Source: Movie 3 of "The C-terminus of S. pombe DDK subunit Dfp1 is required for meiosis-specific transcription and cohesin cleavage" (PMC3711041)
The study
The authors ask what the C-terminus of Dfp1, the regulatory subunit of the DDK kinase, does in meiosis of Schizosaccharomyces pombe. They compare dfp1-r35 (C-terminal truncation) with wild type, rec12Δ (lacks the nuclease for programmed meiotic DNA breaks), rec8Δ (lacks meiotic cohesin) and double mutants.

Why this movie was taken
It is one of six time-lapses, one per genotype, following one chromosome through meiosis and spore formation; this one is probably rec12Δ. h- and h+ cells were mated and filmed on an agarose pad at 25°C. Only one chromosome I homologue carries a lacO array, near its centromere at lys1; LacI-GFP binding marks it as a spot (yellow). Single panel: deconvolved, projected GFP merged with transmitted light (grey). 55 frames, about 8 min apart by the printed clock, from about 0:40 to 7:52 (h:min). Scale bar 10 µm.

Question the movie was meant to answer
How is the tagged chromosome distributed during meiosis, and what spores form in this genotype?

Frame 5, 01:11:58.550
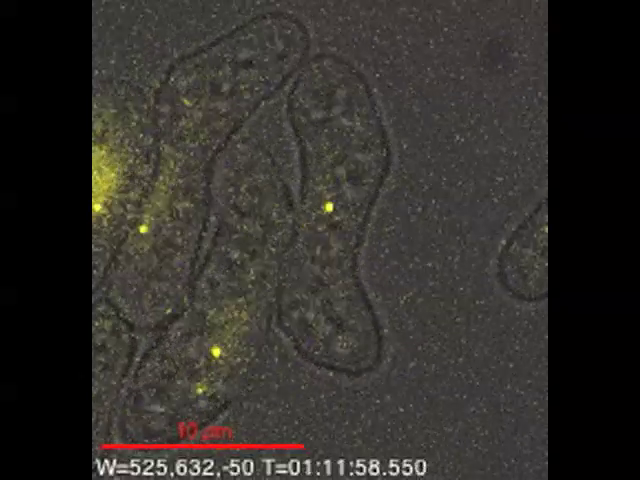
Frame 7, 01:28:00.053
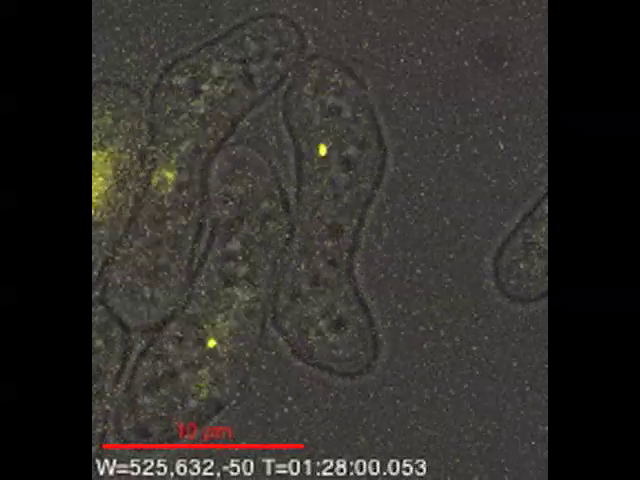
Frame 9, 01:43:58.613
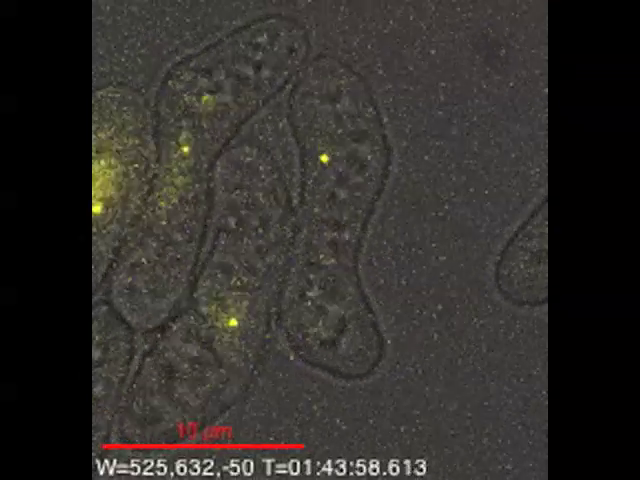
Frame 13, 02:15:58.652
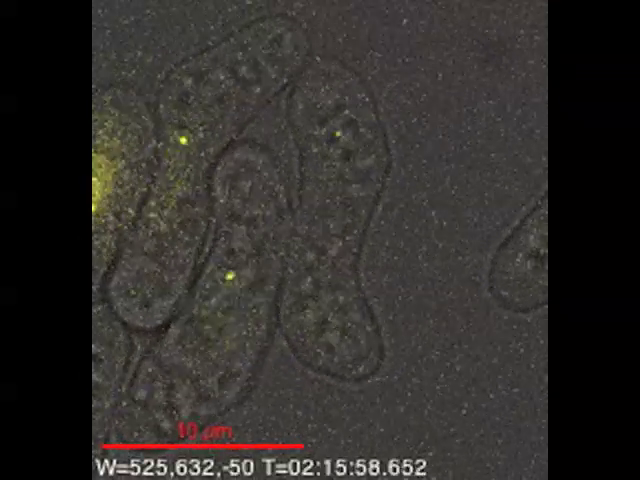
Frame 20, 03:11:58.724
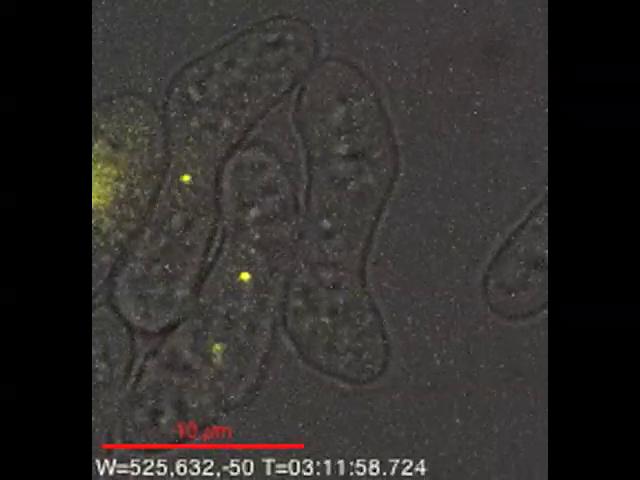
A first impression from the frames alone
Nuclear LacI-GFP haze disappears just before the first visible division, then reappears as two patches. Frames: at 02:00 a clear haze surrounds the focus. At 02:16 it is faint and the focus looks small. At 02:24 no haze is visible although the focus is bright. By 02:40 some haze is back around the focus, and a second patch lies about 6.5 µm away. Established: in fission yeast meiosis, nuclear proteins spill transiently into the cytoplasm around anaphase II (virtual nuclear envelope breakdown), although the envelope looks intact. Inference: free LacI-GFP may have left the nucleus and been reimported into two daughter nuclei. If this is meiosis I, the leak comes a division early. If the leak marks meiosis II timing, this cell may combine meiosis I chromosome behaviour with a meiosis II nuclear programme, which could explain why spores follow with no second division. A thinly stretched anaphase nucleus, or a nucleus out of focus, is the simpler alternative.

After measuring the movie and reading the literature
Nuclear glow fades briefly during first meiotic division
In one of two usable dividing yeast cells in this movie the faint green glow of the nucleus almost vanishes for 8-16 minutes and returns as two patches, but this happens while the nucleus is dividing, also occurs in two cells of another mutant that go on to divide again, and the movies cannot tell a stretched nucleus from a leaky one.

No available test shows where the lost GFP went: there is no envelope marker, no raw stack, and the one possible test, a cytoplasmic rise, fails on its own positive control. The cause below is therefore inference.

What is seen: in the third cell the nuclear LacI-GFP haze falls from 11,076 at frame 12 to 3,826 and 1,262 at frames 13-14 and returns to 10,614 at frame 15. At frame 14 the tag and background are normal. The loss lies during separation, not before it: by frame 14 a faint second patch is 7.2 um away. The other usable cell in this movie shows no complete loss, and the third cell's haze fades again later without dividing. The field is dfp1-r35, not rec12-delta, by match to Fig. 5A.

Across movies, a first-division dip appears in 4 of 6 measured cells: dfp1-r35 1 of 2, rec12-delta 2 of 2, dfp1-r35 rec12-delta 1 of 1, wild type 0 of 1. The dip therefore does not require the Dfp1 truncation in these cells. Whether wild type differs cannot be said from one cell with brighter nuclei. The same kind of loss is seen at the second division in 2 of 2 wild-type cells, where a leak is established.

The proposed meiosis II programme is the weakest part. Both rec12-delta cells that dip later show separated sisters, so a dip did not predict stopping. By eye, spore outlines follow the third cell's dip by about three hours but the second cell's sister separation by about 1.3 hours; that is one cell each.

Between stretching and leaking, I favour stretching at about 55%. A trail joins the poles in the double mutant, where one daughter is bright while the other is dark, and residue lags between the poles in rec12-delta. Against this, summed signal fell in all four cells, the haze area did not grow in the double mutant, the faint mid-cell signal in the main cell does not mark a bridge, and the wild-type cell kept its haze. A leak stays at about 30%.

The nearest opened paper, PMC4735346, already describes anaphase I barrier loss in nup132-delta. The source paper reports the single reductional division in 55.56% of dfp1-r35 cells; the passages I read do not mention the haze. What remains new is a descriptive dip in a few mutant cells of uncertain cause.

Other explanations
(a) Real leak and re-import at anaphase I, about 30%. For: the curve resembles wild-type second divisions, 2 of 2 cells (81.0k, 24.7k, 88.6k, f9-f11; 44.3k, 17.0k, 6.8k, 28.0k, f7-f10; focus not masked and second cell partly off-frame). Against: trail in s6, lagging residue in s4. The cytoplasm test has no power: no rise even in the wild-type second division (2.84, 2.16, 2.31).
(b) Meiosis II programme run early and explaining the single division, about 5%. Against: 2 of 2 rec12-delta cells with the dip later show separated sister foci; and by eye the third cell's spore outline appears about 3 h after its dip (not before about 5:20), but about 1.3 h after sister separation in the second cell (about 4:24-4:32). That timing is one cell against one. No meiosis II marker was filmed.
(c) Focus or codec loss alone, about 10%; it probably adds to the depth. For: focus also dim at f13, weak signal, later unexplained fading, block artefacts, jump at f25. Against: focus and background normal at f14.

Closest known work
PMC4735346 (opened), the nearest: review stating closed meiosis I in wild type, mixing at anaphase II, barrier loss at anaphase I in nup132-delta, and precocious meiosis I leakage on Sid1 overexpression. Same: nuclear signal lost at first division, if ours is a leak. Left as new: only that a transient loss of LacI-GFP haze is seen in dfp1-r35, rec12-delta and double-mutant cells. It also notes tws1 (Cdc2 allele) making two diploid spores after meiosis I.
PMC7712896 (opened): nuclear proteins diffuse out at onset of anaphase II; absent in spo5 mutants. Same as the wild-type second-division loss here; differs: not meiosis I.
PMC3711041 (opened): source. PMC2994640 (abstract only): DDK and Rec8 cleavage, no envelope readout.

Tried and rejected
Cytoplasmic rise as a leak test: positive control negative. Whole-cell sum in a check: contaminated by the scale-bar label; polygon redrawn in a check. Main-movie cell 2: totals contaminated by a bright neighbour and fall steadily (167, 146, 125, 121 in f13-f16) without recovery; only the shape was used. s4 frames 8-10: background box invalid, ignored. s4 lower cell is noisy before its dip (3.2k-5.1k). A check values include the focus. s5 and s7: viewed only.

